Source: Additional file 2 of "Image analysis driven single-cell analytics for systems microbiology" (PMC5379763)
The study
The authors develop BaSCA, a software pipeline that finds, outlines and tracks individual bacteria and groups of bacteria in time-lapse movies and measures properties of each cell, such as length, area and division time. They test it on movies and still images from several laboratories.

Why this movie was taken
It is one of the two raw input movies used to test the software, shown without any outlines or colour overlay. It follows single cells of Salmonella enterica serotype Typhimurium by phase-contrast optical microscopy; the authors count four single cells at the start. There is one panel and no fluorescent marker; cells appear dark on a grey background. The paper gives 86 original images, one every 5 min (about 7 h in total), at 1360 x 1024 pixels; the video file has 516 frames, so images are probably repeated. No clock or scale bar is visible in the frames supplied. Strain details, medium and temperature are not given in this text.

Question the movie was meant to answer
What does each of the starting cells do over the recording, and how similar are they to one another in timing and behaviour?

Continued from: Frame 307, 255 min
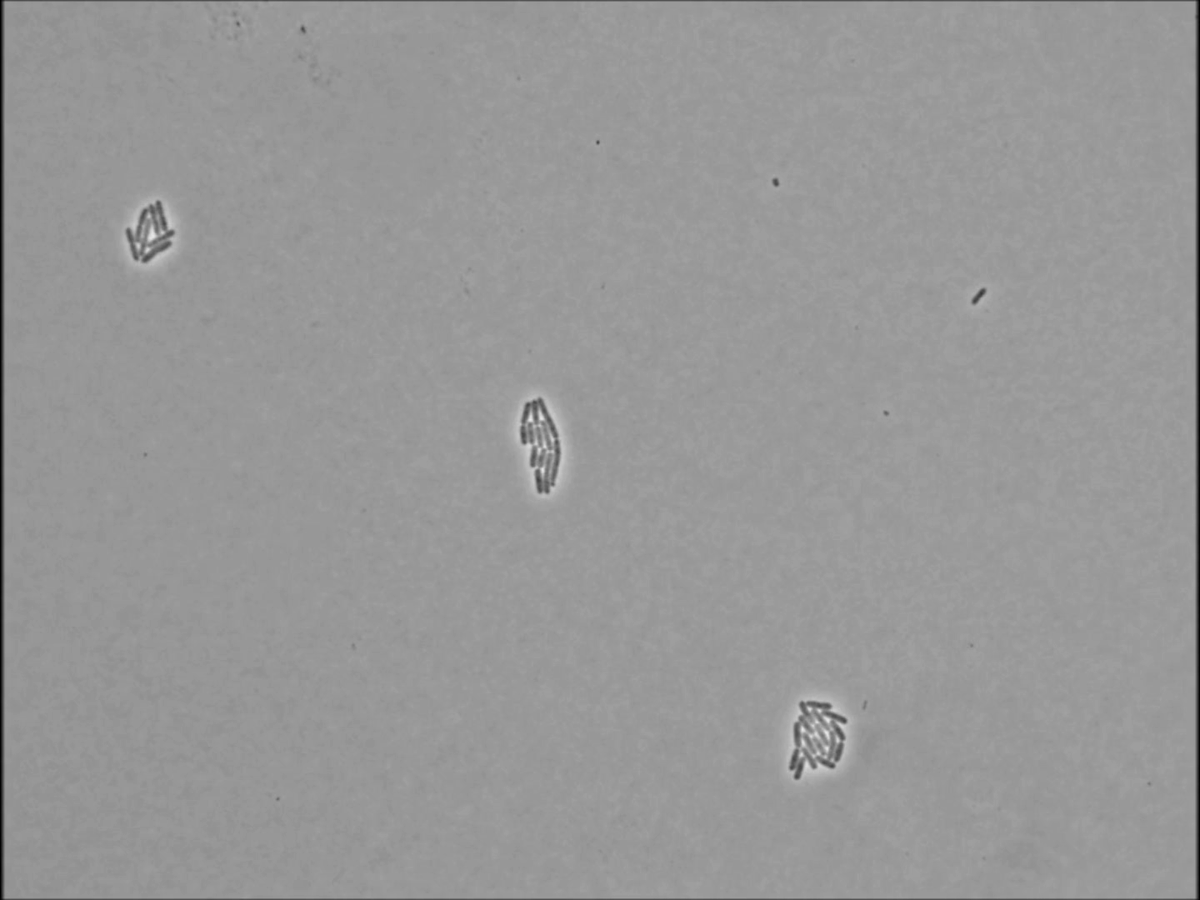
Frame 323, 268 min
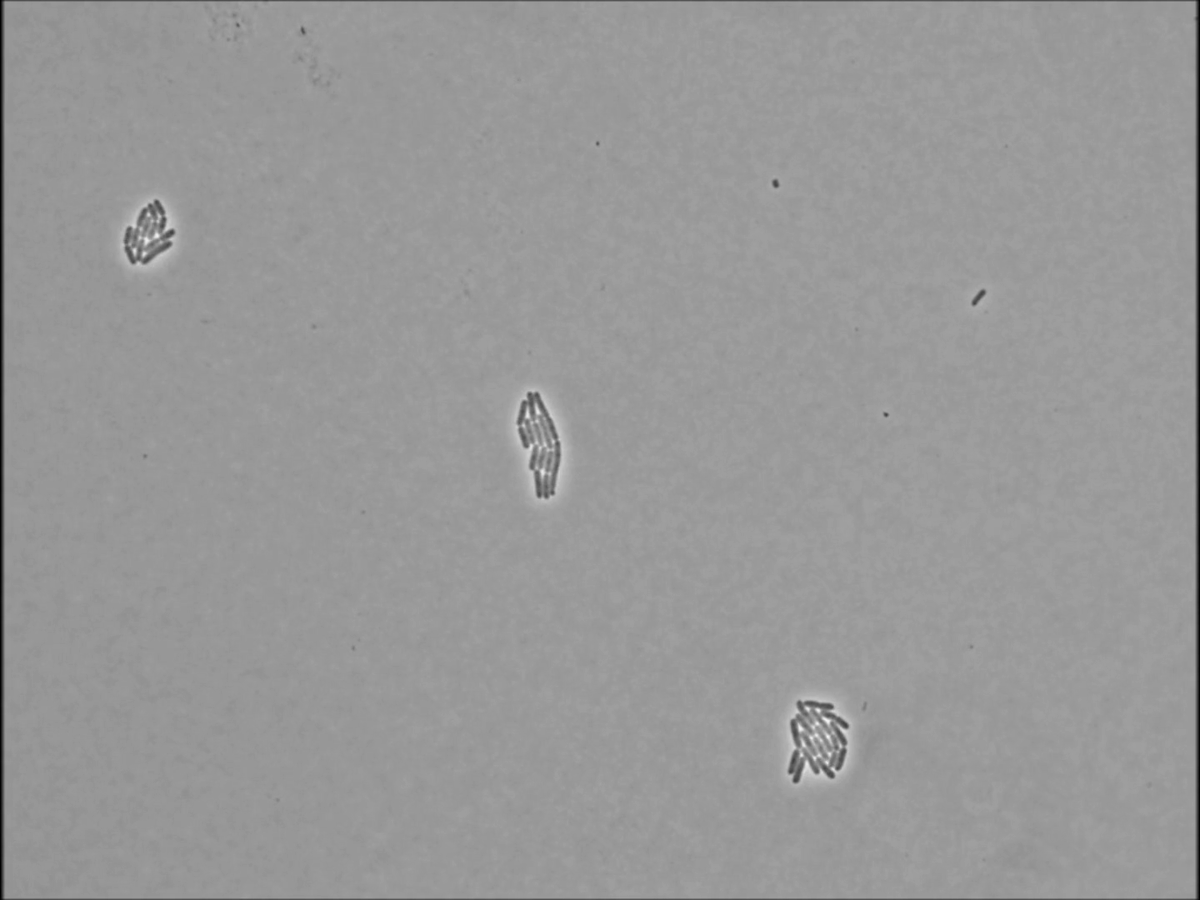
The left clone goes through a burst of divisions while the other two mostly elongate, so the clones are now at different points in their cycles. Between 255 and 264 min the left clone's cells lengthen and close in on the cell-free gap. Its outer left cell kinks by about 260 min and has split by 266 min, and several of the upper and inner rods show new midcell breaks, taking the clone from about seven or eight cells to roughly eleven or twelve. Near-synchrony is expected when cells share a recent ancestor but each sets its own septation time. The apparent suddenness partly reflects the 5-min sampling.

The outer rod of the left clone's lower flank takes no part. It has been a single cell since about 165 min and has kept almost the same length since about 245 min, so it looks arrested rather than merely late, within a clone whose other cells divide normally.

The central clone extends mainly along its long axis, because its aligned rods add their elongation in the same direction. The lowest clone's rods also lengthen, with few clear new divisions. The right founder remains unchanged.

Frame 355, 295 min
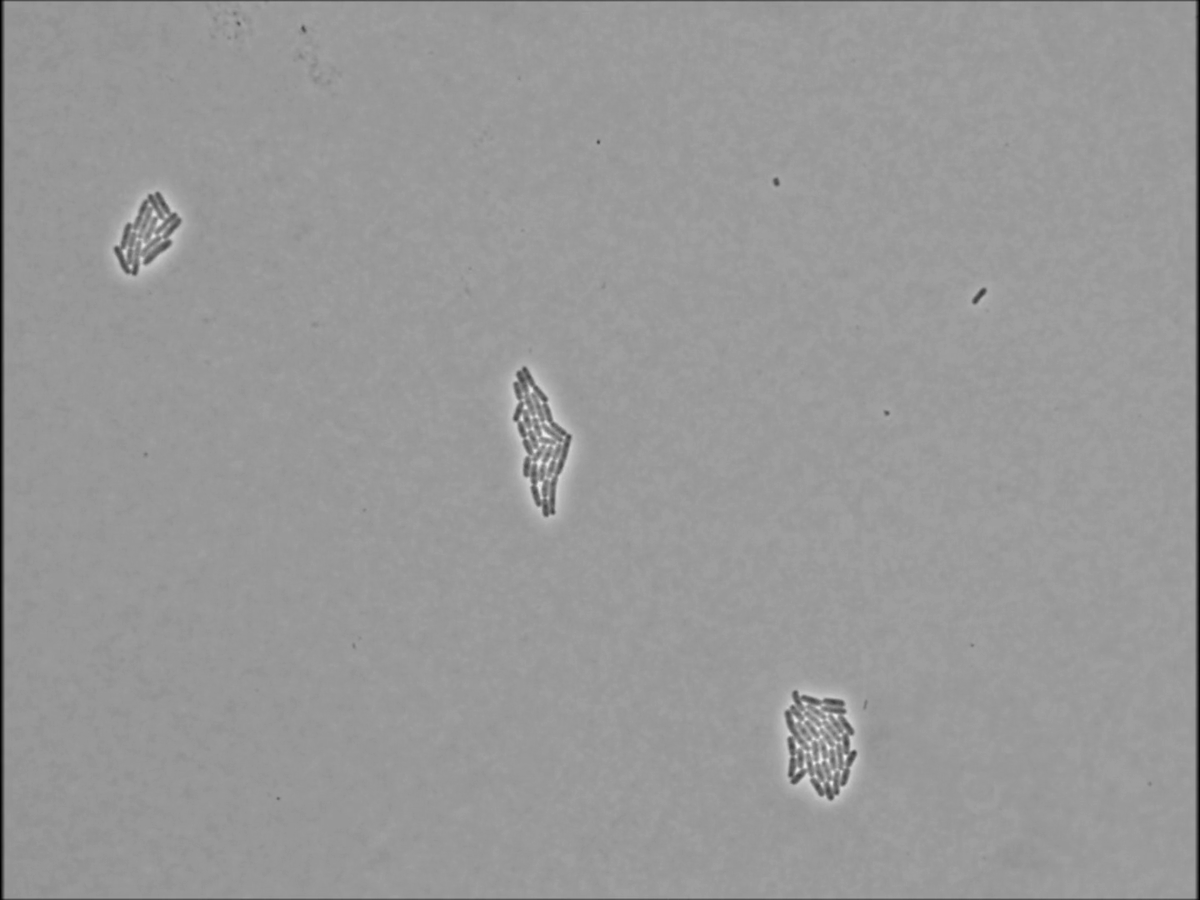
The phases have now reversed: the central and lowest clones go through a wave of divisions while the left clone, which divided just before 268 min, mostly elongates. In the central clone, new breaks appear along many rods, mainly from 282 min onward, taking it to nearly thirty cells. The lowest clone gains short daughters from about 270-278 min and now has just over thirty, though crowding makes both counts approximate. Growth is still sustained, with no clear sign of nutrient limitation. The outer flank rod of the left clone stays single and does not lengthen.

The central clone also buckles. Its end-to-end rods lengthen along one axis until its right flank folds sharply outward between about 286 and 295 min, leaving two aligned domains in a chevron. Compression from growth probably exceeds what adhesion and neighbours can resist, and the junctions between cells act as hinges. In the lowest clone, the splayed lower-left pair swings in line with the patch by about 282 min, probably pushed by neighbours.

The right founder remains arrested.

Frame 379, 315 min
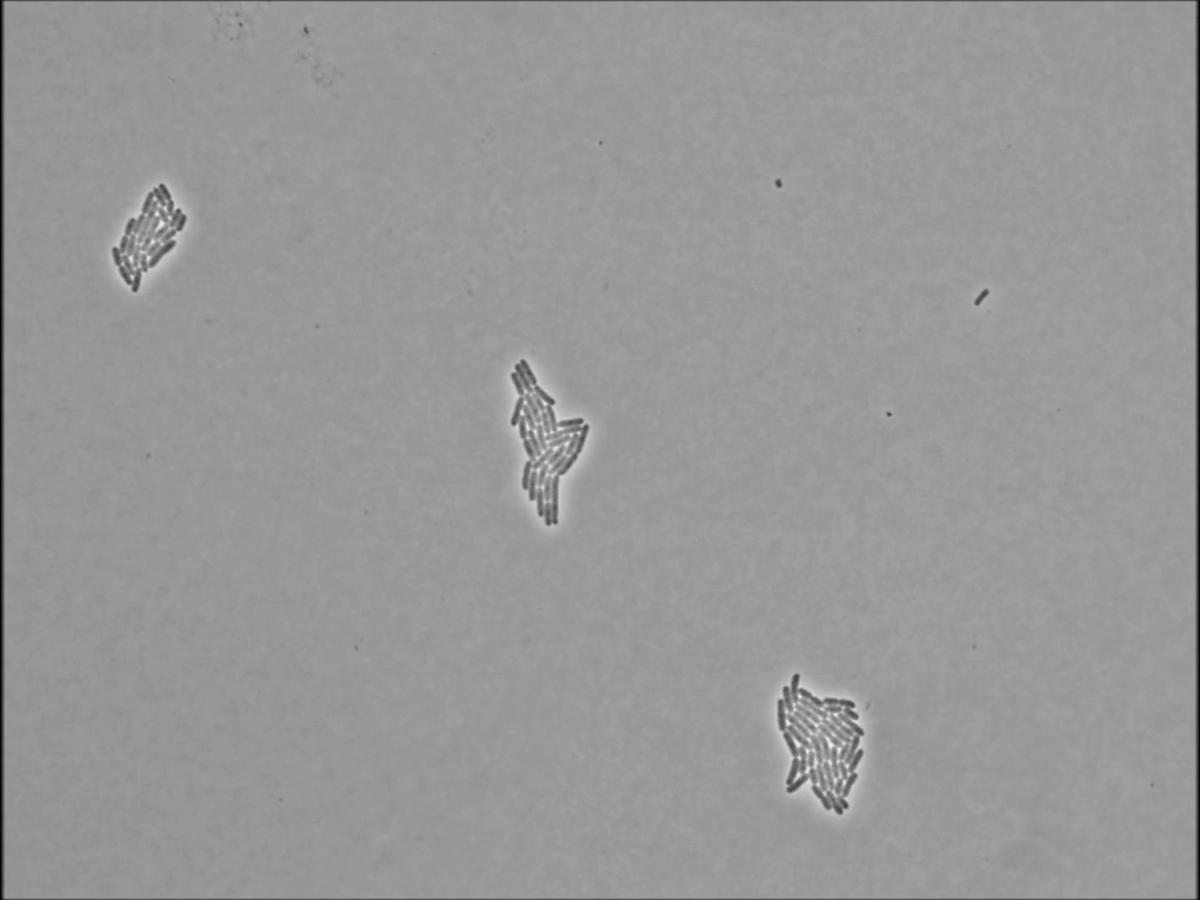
The left clone goes through another round of division while the central clone now releases much of its growth sideways. In the left clone, new septal breaks spread from about 295 to 310 min, some 40-45 min after its last burst, and the daughters push outward at the lower end, extending the clone by nearly 30% along its axis. Its outer flank rod again stays single and unlengthened beside them.

In the central clone, the rods above the earlier fold swing from oblique to nearly perpendicular to the clone's long axis from about 298 to 312 min, while those below tilt outward, driving the tip out as a wedge. Over the interval the clone lengthens only about 10% but widens by roughly a third. Once bent, the rods probably keep rotating because their continued elongation pushes the hinge further out.

The central and lowest clones expand mainly by elongation, with few clear new divisions. In the lowest clone, an edge cell projects increasingly beyond the upper margin and turns upright by 315 min, probably pushed by neighbours. All three footprints grow by roughly 31-36% in these 20 min, doubling about every 45-51 min and giving no sign of slowing.

The right founder remains arrested.

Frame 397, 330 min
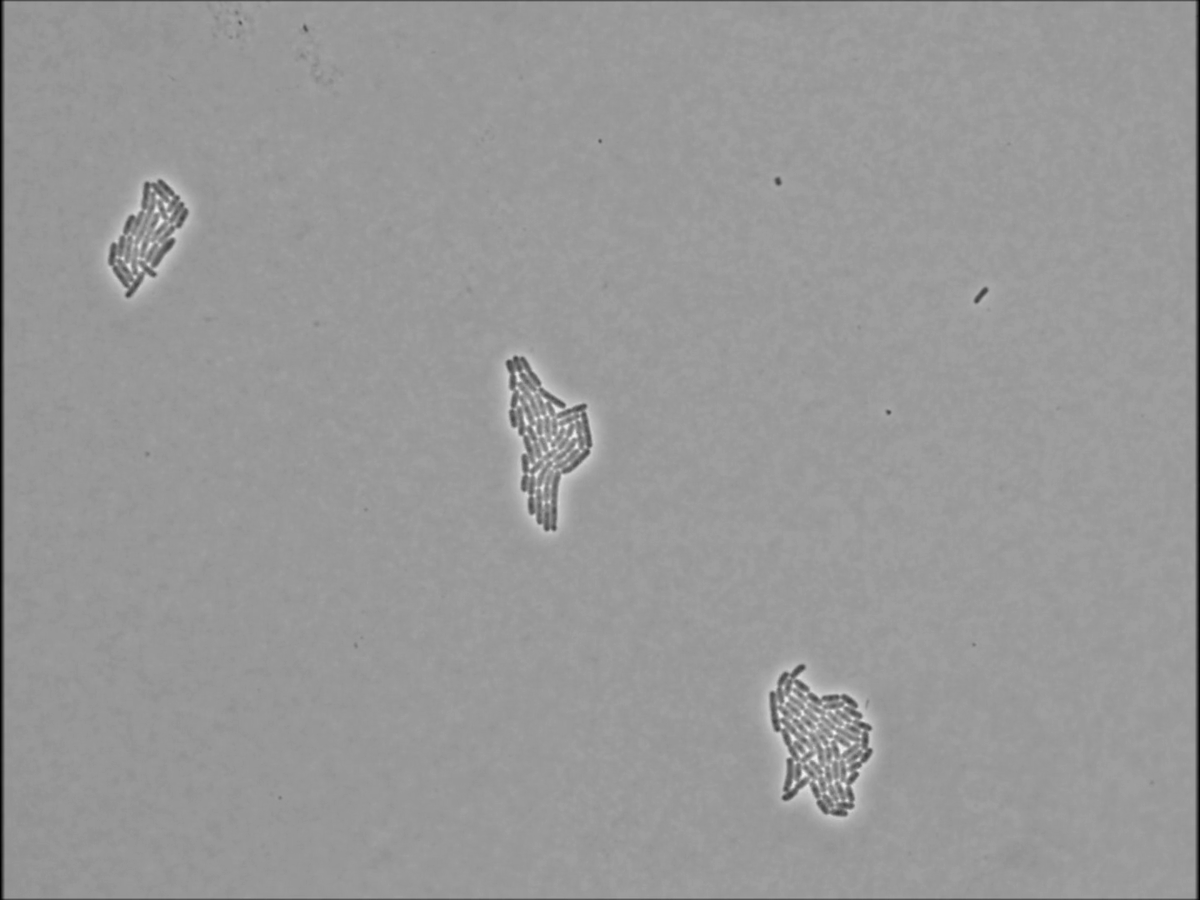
The central and lowest clones enter another round of division about 40 min after their last wave, so the cycle still shows no clear slowing. Short cells and new breaks appear along the central clone's left flank and inside the lowest clone, most clearly by 325-330 min, though crowding prevents exact counts.

Division also changes how the central clone carries its growth forces. Its wedge stops pushing outward as a point: by about 325 min the outer lower rods kink and their upper segments turn upright, blunting the wedge into a rounded bulge. Fresh septa probably act as hinges, so compression folds the rods there. This qualifies my earlier idea that elongation would simply keep driving the original hinge outward.

In the lowest clone, the projecting upper-edge cell tips away from upright, and cells at the lower tip fold sideways by 330 min. The left clone expands modestly as a rod at its lower end swings outward, with another short cell now protruding beside it. The right founder remains arrested.

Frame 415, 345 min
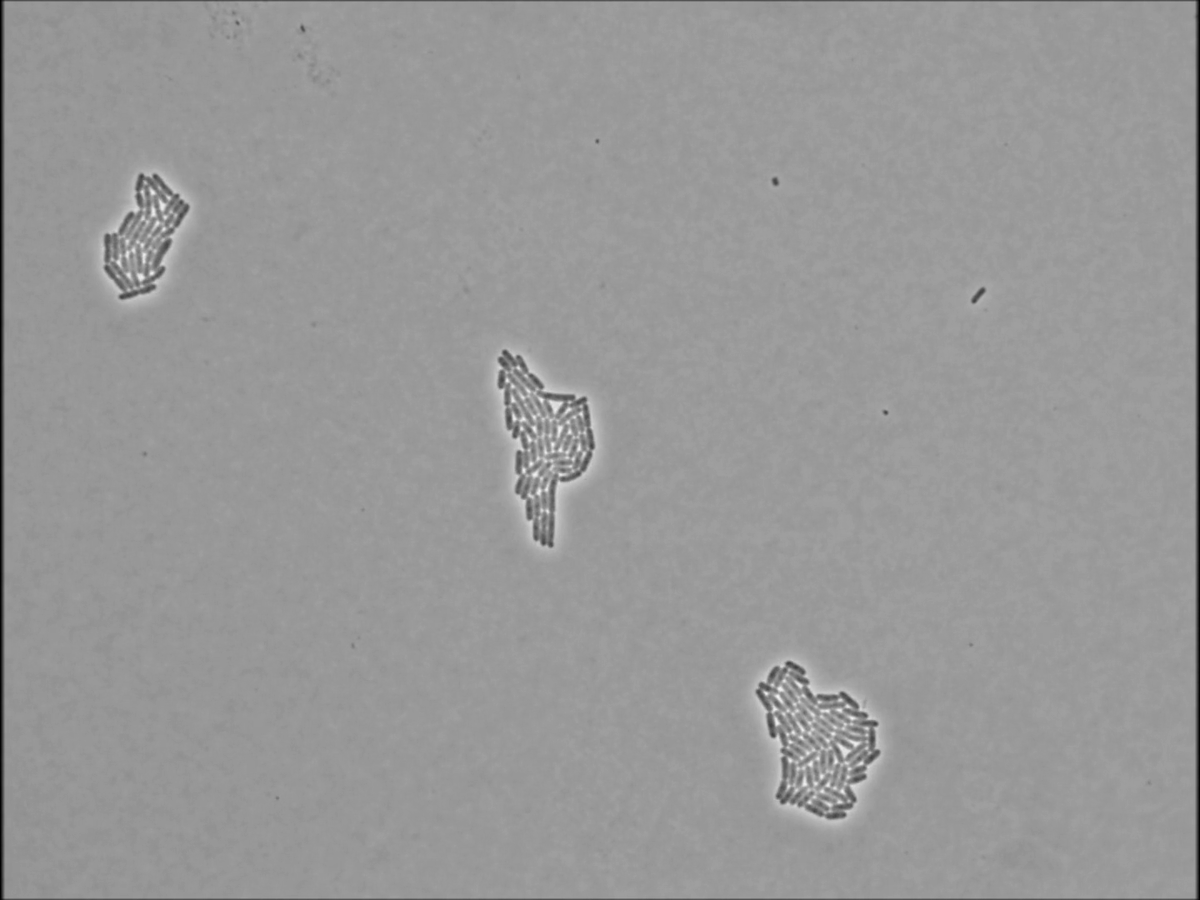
Growth is now reshaping the clone margins: rods that projected outward are turned to lie along the edge. In the lowest clone, the upper projecting cell folds over the top by 335 min, and the notch beside the splayed lower-left cells closes abruptly between 338 and 340 min as neighbours swing together. The left clone's lower rod also turns nearly crosswise, so its lower end becomes a blunt cap. Pressure from growing neighbours, with adhesion or the overlying gel resisting protrusion, probably drives this. Edge alignment is also known from other rod-shaped microcolonies.

The central clone lengthens about 10-15%, largely through its aligned lower tail, while its bulge rounds further as lower outer rods curl toward that tail. A long upper-flank rod rotates to bridge a widening cell-free gap, and a smaller gap opens in the lowest clone's right flank. Both probably reflect uneven local rotation, not cell loss.

Expansion continues without clear slowing; the right founder remains arrested.

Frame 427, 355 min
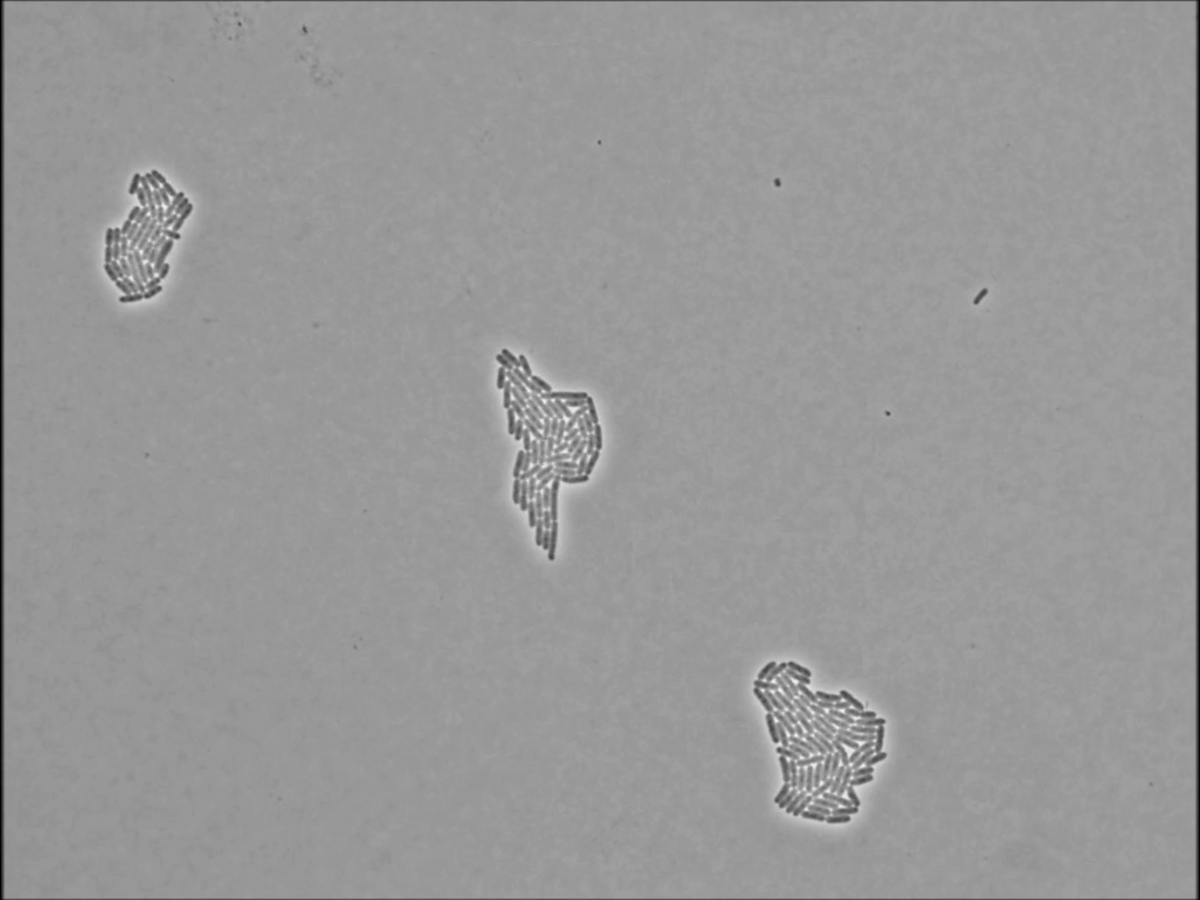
The central and lowest clones are mostly elongating, and this growth is filling some of the spaces left by earlier folding, while the left clone is dividing. In the central clone, the gap beneath the bridging rod narrows by 350 min and is nearly closed by 355 min, as bulge cells press up against the rod, which now lies along the upper edge. This supports uneven rotation, not cell loss, as the gap's origin. The gap near the left clone's upper end also closes while its outer rod tilts outward. The lowest clone's right-flank gap persists, probably because its bordering rods still splay outward.

The central clone lengthens by about 6-7%. Its blunt tail becomes pointed as the inner file extends past its neighbours, suggesting that aligned files can slip along one another.

In the left clone, new breaks run through most rods between about 345 and 355 min, some 45 min after its last round, and a short cell on its right flank juts out crosswise, probably a recent daughter squeezed outward by neighbours. The arrested flank rod just beside it remains undivided. Few new divisions are clear in the other two clones, as expected midway between their waves. All three footprints grow by about 12-14% in 10 min, and the right founder remains arrested.

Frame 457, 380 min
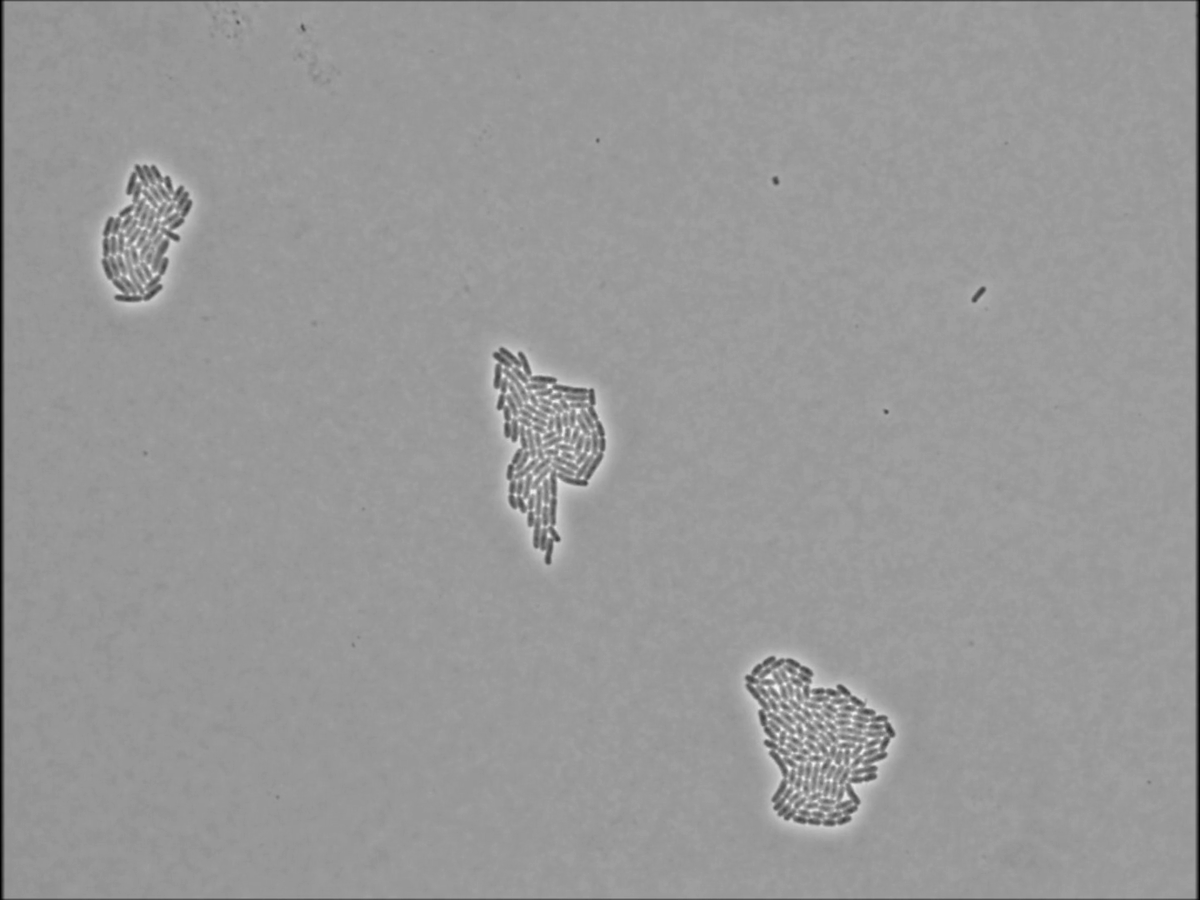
All three active clones almost stop expanding soon after 355 min and then begin to recover, while divisions continue. Each footprint had been growing by about 6-9% every 5 min; it gains only about 1-2% per exposure from 355 to 370 min, about 3% by 375 min and about 5% by 380 min. Because clones of different size and far apart slow and recover together, a shared change such as temperature or medium conditions is likelier than local crowding, and recovery argues against exhausted nutrients. Nothing in the frames identifies the cause.

Division does not wait for elongation. New septal breaks spread through almost the whole lowest clone between about 360 and 375 min and through much of the central clone by 380 min, about 40-45 min after their last round, so daughters are born short. The left clone, which divided just before, adds only a few. These waves spread at their usual pace, so more closely spaced exposures are an unlikely explanation for the pause. In *E. coli* after an abrupt cooling, cells likewise keep dividing while their volume falls (PMC13336770), but cooling is only one possible explanation here.

The lowest clone's right-flank gap closes by about 368-372 min, supporting uneven rotation as its cause. The central tail breaks and kinks by 380 min, with a short cell angled outward, probably at a fresh septum. The right founder remains arrested.

